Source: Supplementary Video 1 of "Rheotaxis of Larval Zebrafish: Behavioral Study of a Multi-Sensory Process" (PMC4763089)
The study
The authors film freely swimming wild-type zebrafish larvae, 5 to 9 days post fertilization, in a radial flow towards a suction point, with or without light and with or without a working lateral line, and measure their swim bouts.

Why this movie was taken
It illustrates the image-processing method on one larva (age and sensory condition not stated). There is no fluorescent marker. Left: binarized silhouette, white in Step 1; in Step 2 split into tail (magenta) and head (blue). Middle: the same steps over the grayscale image, with equivalent ellipses and dashed minor axes (green whole body, magenta tail, blue head). Right: enlarged view with a red dashed line, probably the fitted curvature. Bottom right: curvature κ (per mm) against time, red up to the current time; κ is positive when the center of curvature is on the larva's right. Printed clock 1 to 100 ms, about 1 ms per frame; the assay itself was filmed at 250 Hz. Scale bars 2 mm.

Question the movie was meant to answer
How do the larva's body shape, position and heading change over time, and how well does the automated analysis follow them?

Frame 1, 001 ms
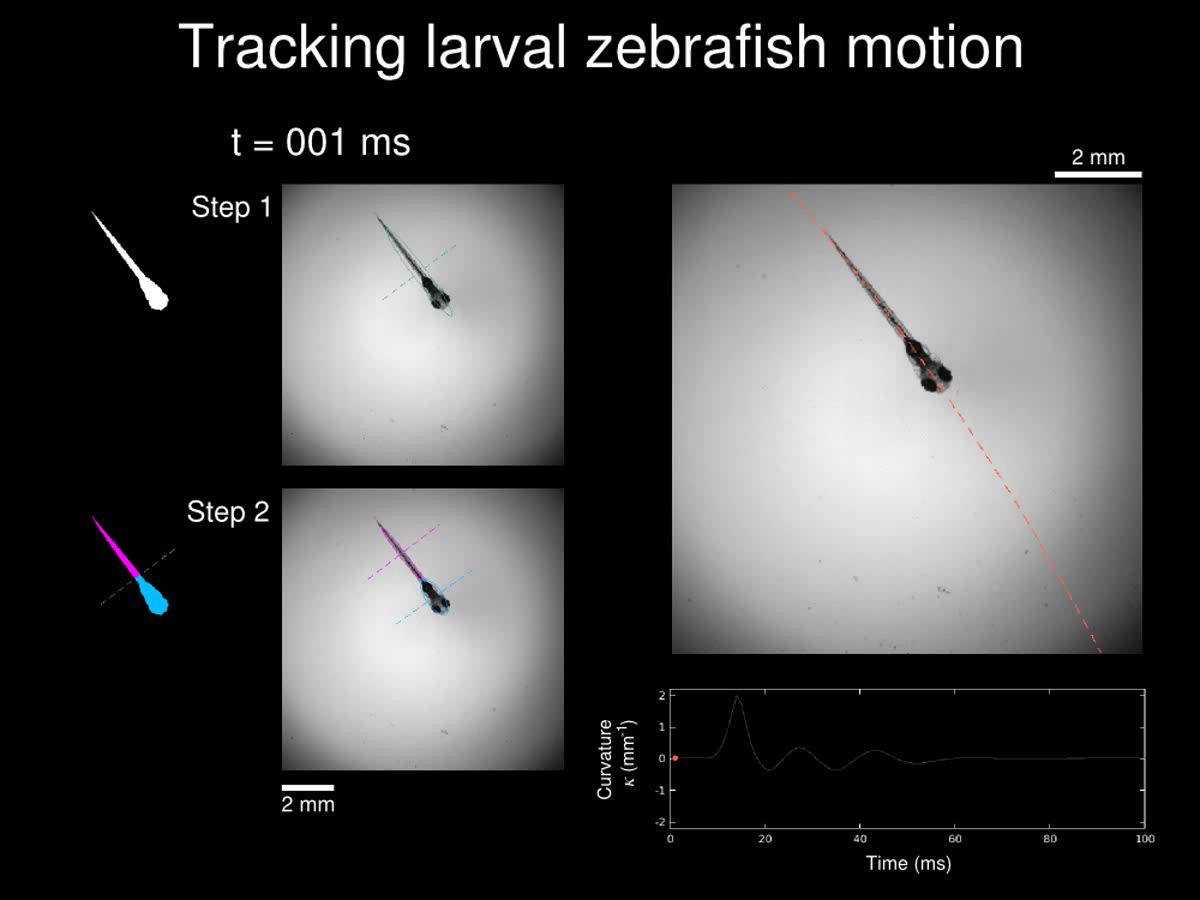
A zebrafish larva about 4.5 mm long is resting between swim bouts, its trunk and tail held almost straight behind the head. The tail and head minor axes are nearly parallel, the fitted arc is almost flat and κ sits at zero, so neither flank is visibly shortening more than the other. Contrast comes from transmitted light, with the melanin-rich eyes darkest, and the dark region behind them is probably the pigmented trunk over the swim bladder.

At this age larvae are known to swim in discrete bouts separated by pauses. Hindbrain reticulospinal neurons recruit spinal circuits, whose motor neurons contract the segmented muscle blocks of one flank while commissural neurons inhibit the other; alternation sends bending waves down the tail. A large first bend to one side reorients the body, and smaller alternating beats push it forward. In rheotaxis, vision and the lateral line, whose hair cells sense water motion over the skin, influence when and which way a larva turns.

The faint full trace previews one large rightward bend followed by damped oscillations, but none has begun. The movie will test whether head and tail ellipses can capture this sequence. A still image cannot say whether the larva is drifting, or what will trigger the bout.

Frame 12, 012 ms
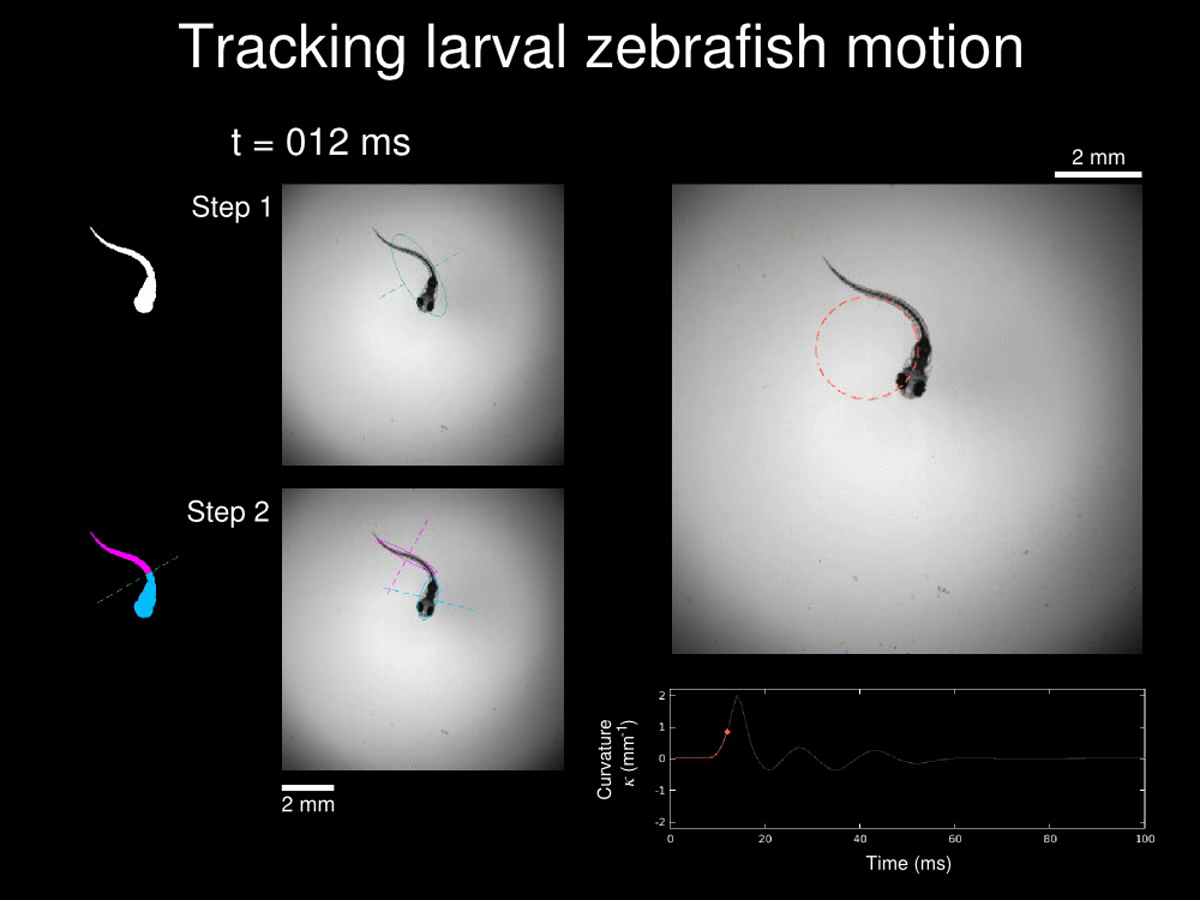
The larva has launched a bout with a fast turn to its right. It stayed straight until about 8 ms, then the right flank shortened along the trunk and front of the tail, taking κ from zero to about 0.9 per mm by 12 ms, still short of the peak. The head has already swung nearly 50 degrees rightward with little forward travel, so this stroke is reorienting the body more than propelling it.

The tail tip lags near its original place and curves the opposite way, giving an S shape. Probably the bend starts rostrally and water drag holds back the thin tip while the wave travels tailward; active left-side contraction there is possible. Descending hindbrain commands probably drive the right motor neurons. The speed resembles an escape C-start, but neither its trigger nor Mauthner cell involvement is visible.

The head and tail axes now diverge clearly, and the fitted circle captures the main bend but misses the tip's reverse curve.

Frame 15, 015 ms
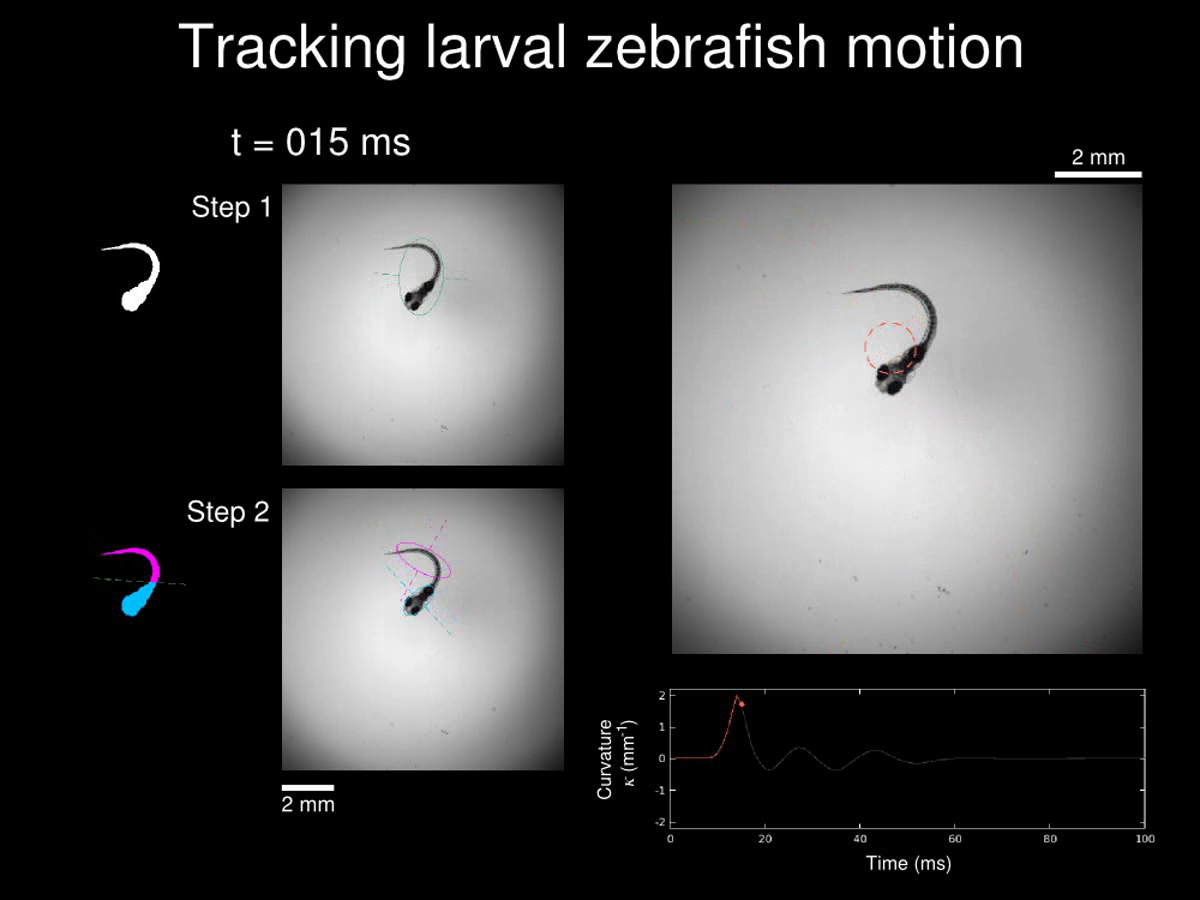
The larva completes its turning stroke as the rightward bend travels down the tail. By 14 ms the tip's reverse curve has straightened out, and by 15 ms the tip also curves rightward, turning the S into a C. This supports a rostral-to-caudal wave with a lagging tip, though the movie cannot separate sequential muscle activation from passive drag. The head swings roughly another 30 degrees rightward, almost all before 14 ms, then nearly stops, with little forward travel.

κ peaks near 2 per mm at 14 ms and dips to about 1.7, yet the tail is still curling while the trunk just behind the head straightens. The dip therefore marks the bend moving tailward rather than the whole body relaxing. Right-side drive to the front segments is probably ending, perhaps with left-side contraction beginning there.

The fitted circle is now tighter than the tail's real arc and cuts across the head and trunk, so κ probably overstates the true bend near its peak.

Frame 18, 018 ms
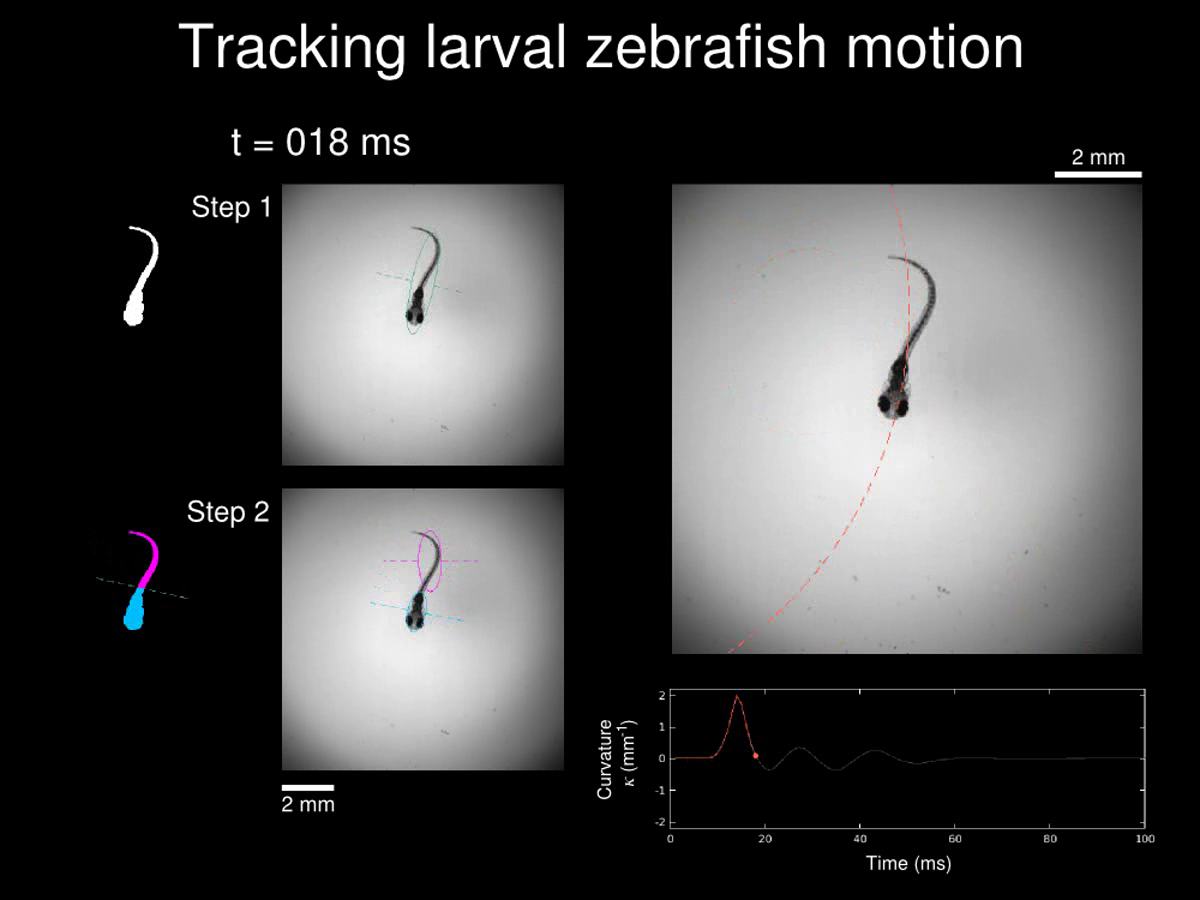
The larva has begun its return stroke: the front of the body now bends left while the rightward bend persists farther down the tail, forming an S opposite to the one at 12 ms. Left trunk muscles are probably contracting while right-side bending finishes caudally. This strengthens the earlier suggestion of left-side activity, because elastic recoil alone would tend to straighten the trunk rather than carry it past straight, though inertia and water forces may contribute.

The head swings back leftward by about 35 degrees, faster each millisecond, undoing part of the turn and leaving a little under 50 degrees of net reorientation so far. The tail tip sweeps leftward more than 1 mm. The head advances about half a millimetre and the whole-body centre about 0.3 mm, so part of the head's advance is uncoiling, but the body is already being pushed forward.

κ falls to about 0.1 per mm, yet the larva is not straight: opposing bends nearly cancel in the head–tail comparison, and the almost flat fitted arc misses the curled tail.

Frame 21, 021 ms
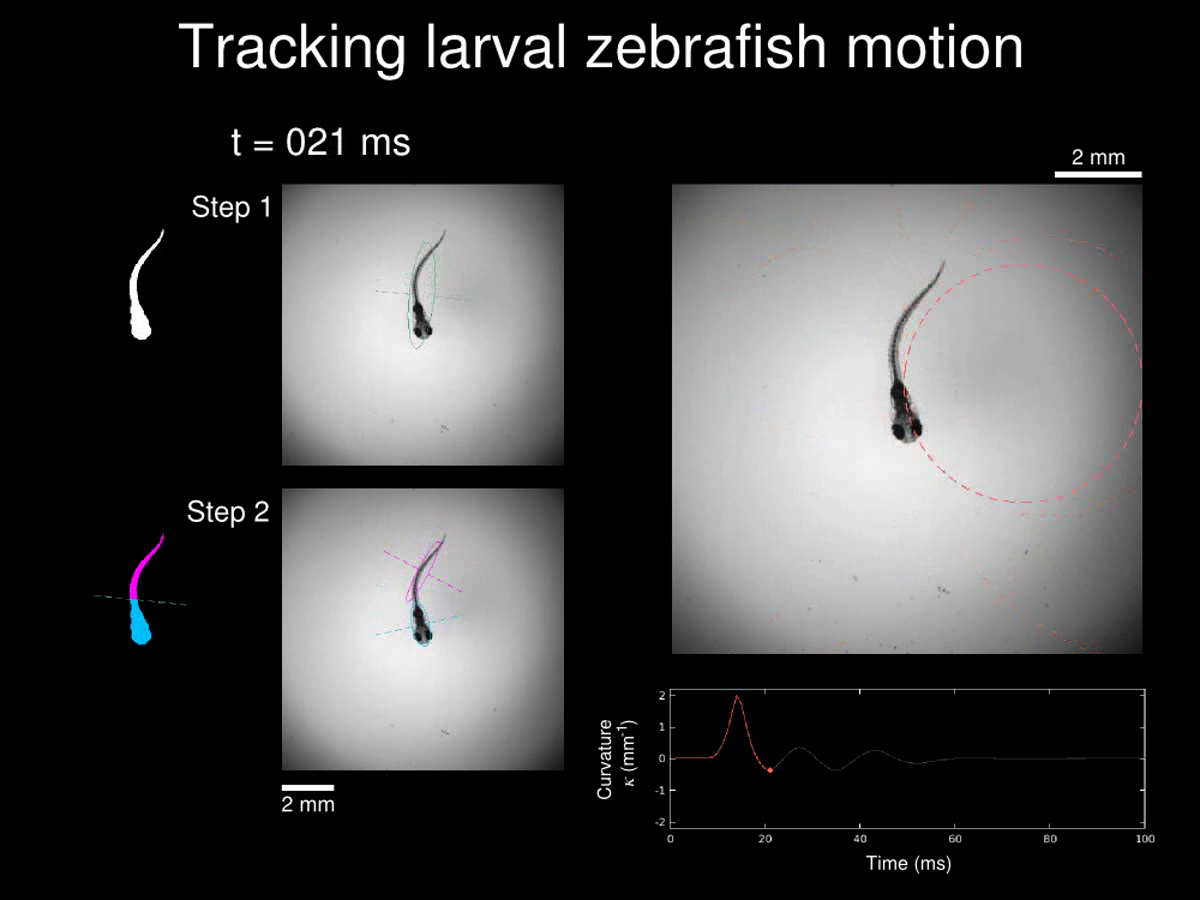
The larva has turned its return stroke into forward thrust. The leftward bend has moved from just behind the head into the front of the tail, while the older rightward bend has run out toward the tip, leaving a mostly left-curved C with only a trace of reverse curve. Left-side muscle is probably driving this bend, and the tail pushes water sideways and backward as its tip sweeps about 1.2 mm leftward.

The whole-body centre now advances about 0.5 mm in 3 ms, nearly matching the head, so this is real propulsion rather than mainly uncoiling. The head swings another 25 degrees or so leftward, slowing each millisecond, and retains only about 25 degrees of its rightward turn. Part of this is probably recoil against the tail sweep, so the final heading is not yet settled.

κ levels off near −0.4 per mm, about a fifth of the first peak, making the bout strongly asymmetric. The fitted circle gets the bend's side right but departs from the outer tail.

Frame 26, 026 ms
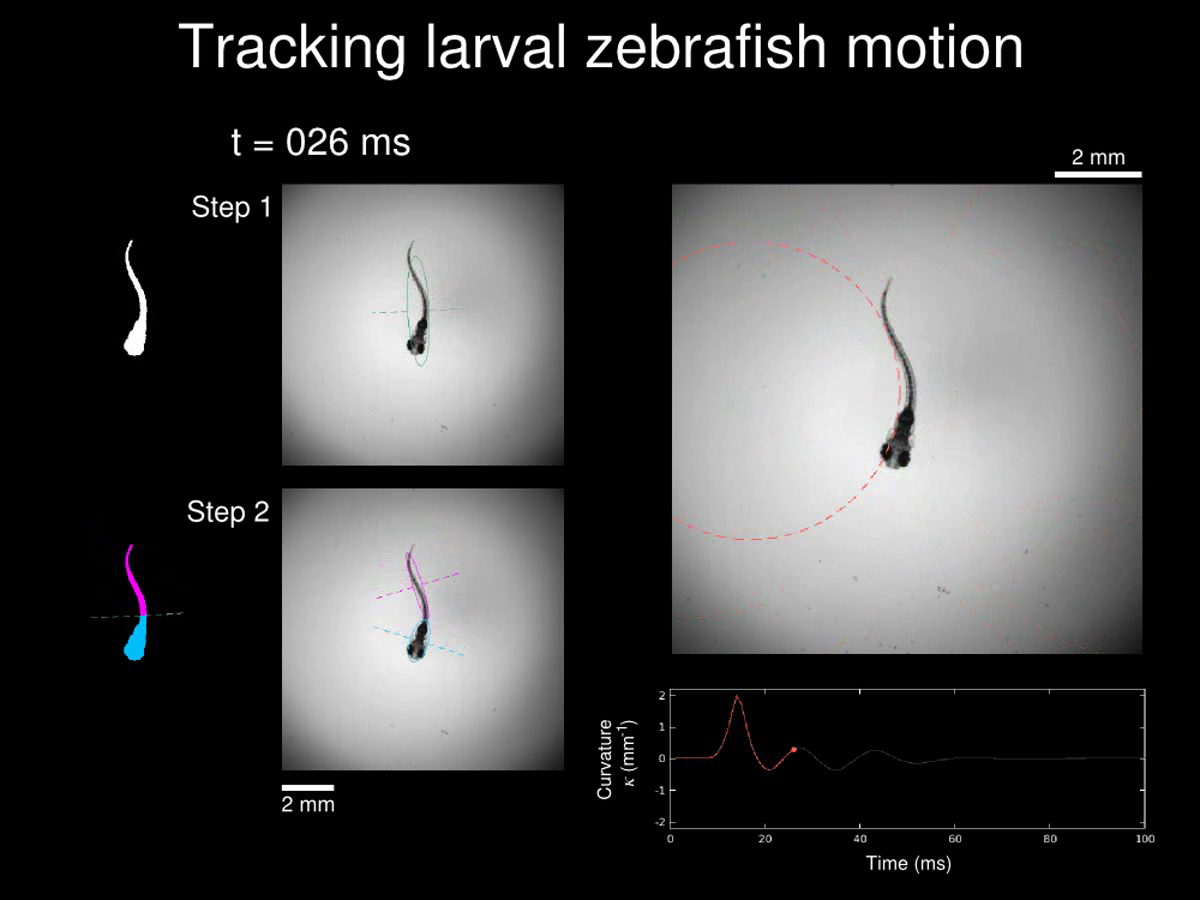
The larva has started its next half-beat: right-side trunk muscle is probably pulling the front of the body into a rightward bend while the leftward bend leaves through the tail tip. The tail first curled farther left, until about 23 ms. A new right bend then formed just behind the head, giving an S like the one at 12 ms but much shallower. This supports left-right alternation of spinal drive with rostral-to-caudal travel, although the movie cannot separate muscle force from elastic recoil.

The tail tip sweeps about 1.2 mm rightward, speeding up, and the whole body advances about 0.6 mm, so thrust continues. The head swings back some 25 degrees rightward, supporting the idea that part of its earlier leftward swing was recoil; the net turn is again near 50 degrees.

κ crosses zero at 24 ms and reaches about +0.3 per mm. That zero again hides a curved tail, as opposing bends cancel. The 7 ms from first peak to trough implies roughly 70 beats per second, fast swimming that in other work recruits fast muscle.

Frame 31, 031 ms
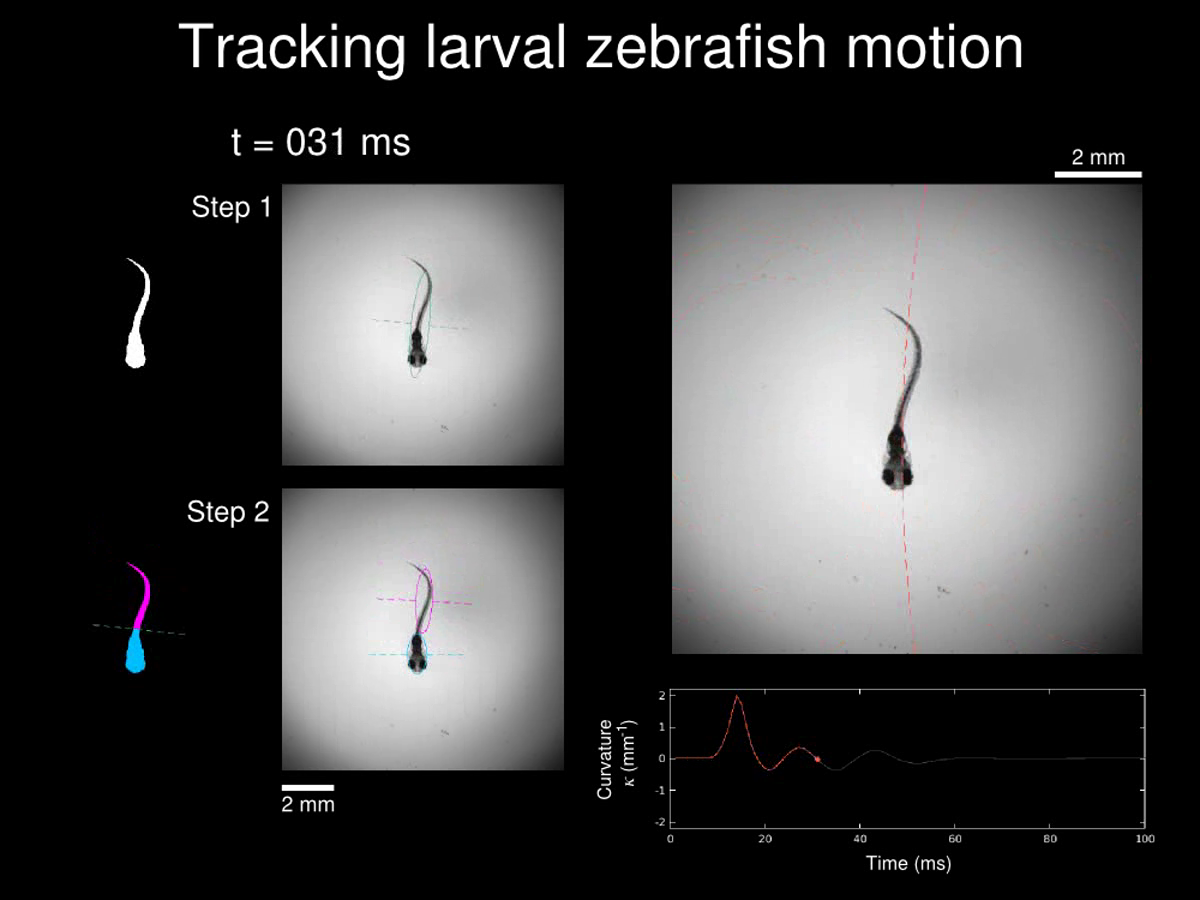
The larva completes its second rightward half-beat and starts the next leftward one. Until about 28 ms the right bend travels back, erasing the tip's reverse curve and leaving a C. The trunk just behind the head then straightens and bends left while the right bend persists in the rear tail, repeating at lower amplitude the S of 18 ms. Left trunk muscles are probably taking over rostrally as right-side bending finishes caudally, although recoil may help.

The head drifts slightly rightward to about 27 ms, then swings nearly 20 degrees leftward by 31 ms, leaving roughly 35 degrees of net turn. The whole-body centre advances about 0.5 mm, so propulsion continues.

κ peaks near 0.35 per mm around 27–28 ms, under a fifth of the first peak, then returns to zero with the tail still strongly bent. The roughly 13 ms between right peaks supports a rate near 70–75 beats per second. Spinal rhythm thus appears nearly steady while bend amplitude falls, consistent with a large turn followed by weaker swimming strokes.

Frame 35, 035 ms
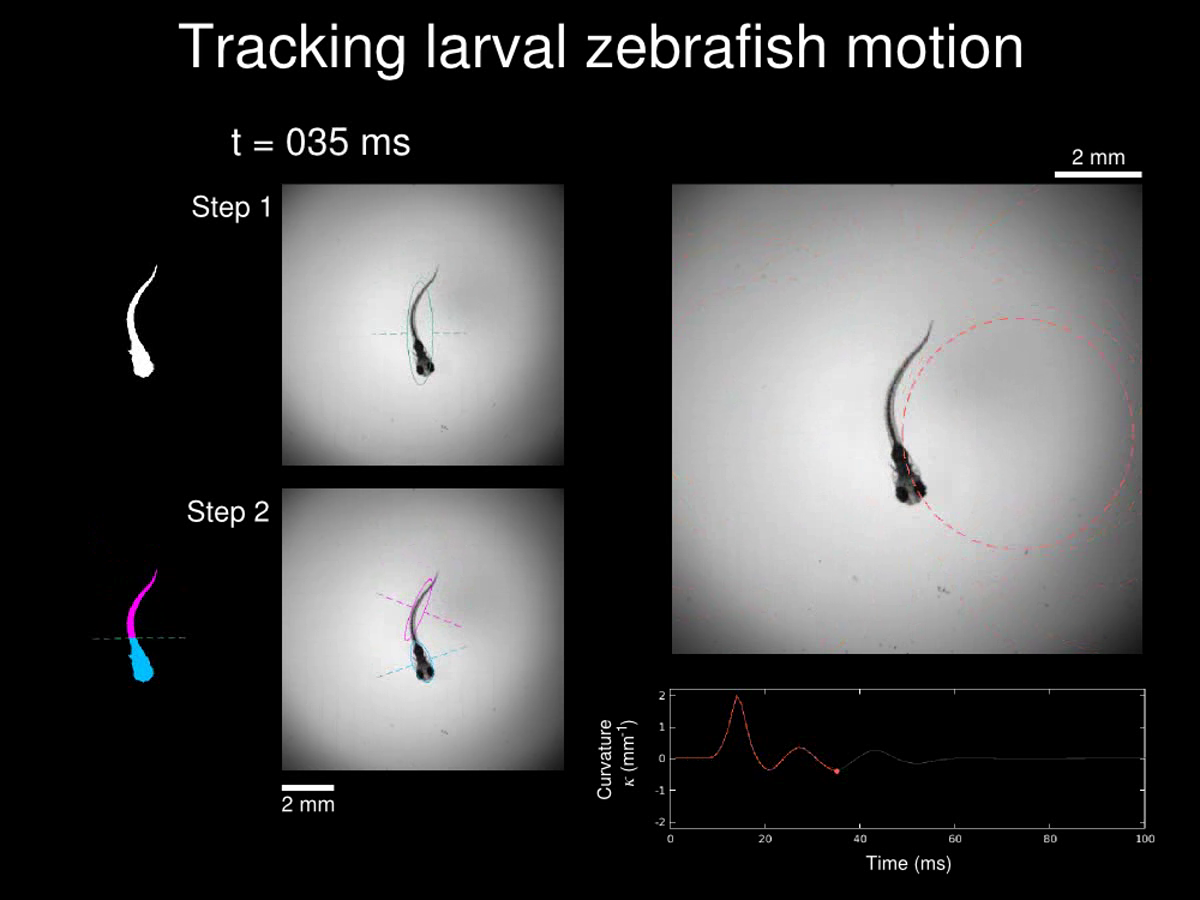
The larva completes its second leftward half-beat, converting the rostral left bend into a sweep of the whole tail. That bend travels from the trunk into the middle of the tail while the older right bend shrinks toward the tip, nearly vanishing by 35 ms and leaving a left-curved C. Left-side muscle is probably shortening progressively down the tail, with water drag delaying the tip.

The tip sweeps about 1.1 mm leftward and the whole-body centre advances roughly 0.4 mm, so the stroke still propels the larva. The head swings nearly 20 degrees leftward, mostly by 33 ms and then slowing, which leaves only 15–20 degrees of net turn.

κ reaches about −0.4 per mm, some 14 ms after the previous trough and nearly as deep, so the rate stays near 70 beats per second. This qualifies my earlier statement of falling amplitude: the rightward peaks dropped sharply, but by κ the left bends have not weakened. The circle follows the front of the tail well but misses the straighter tip.

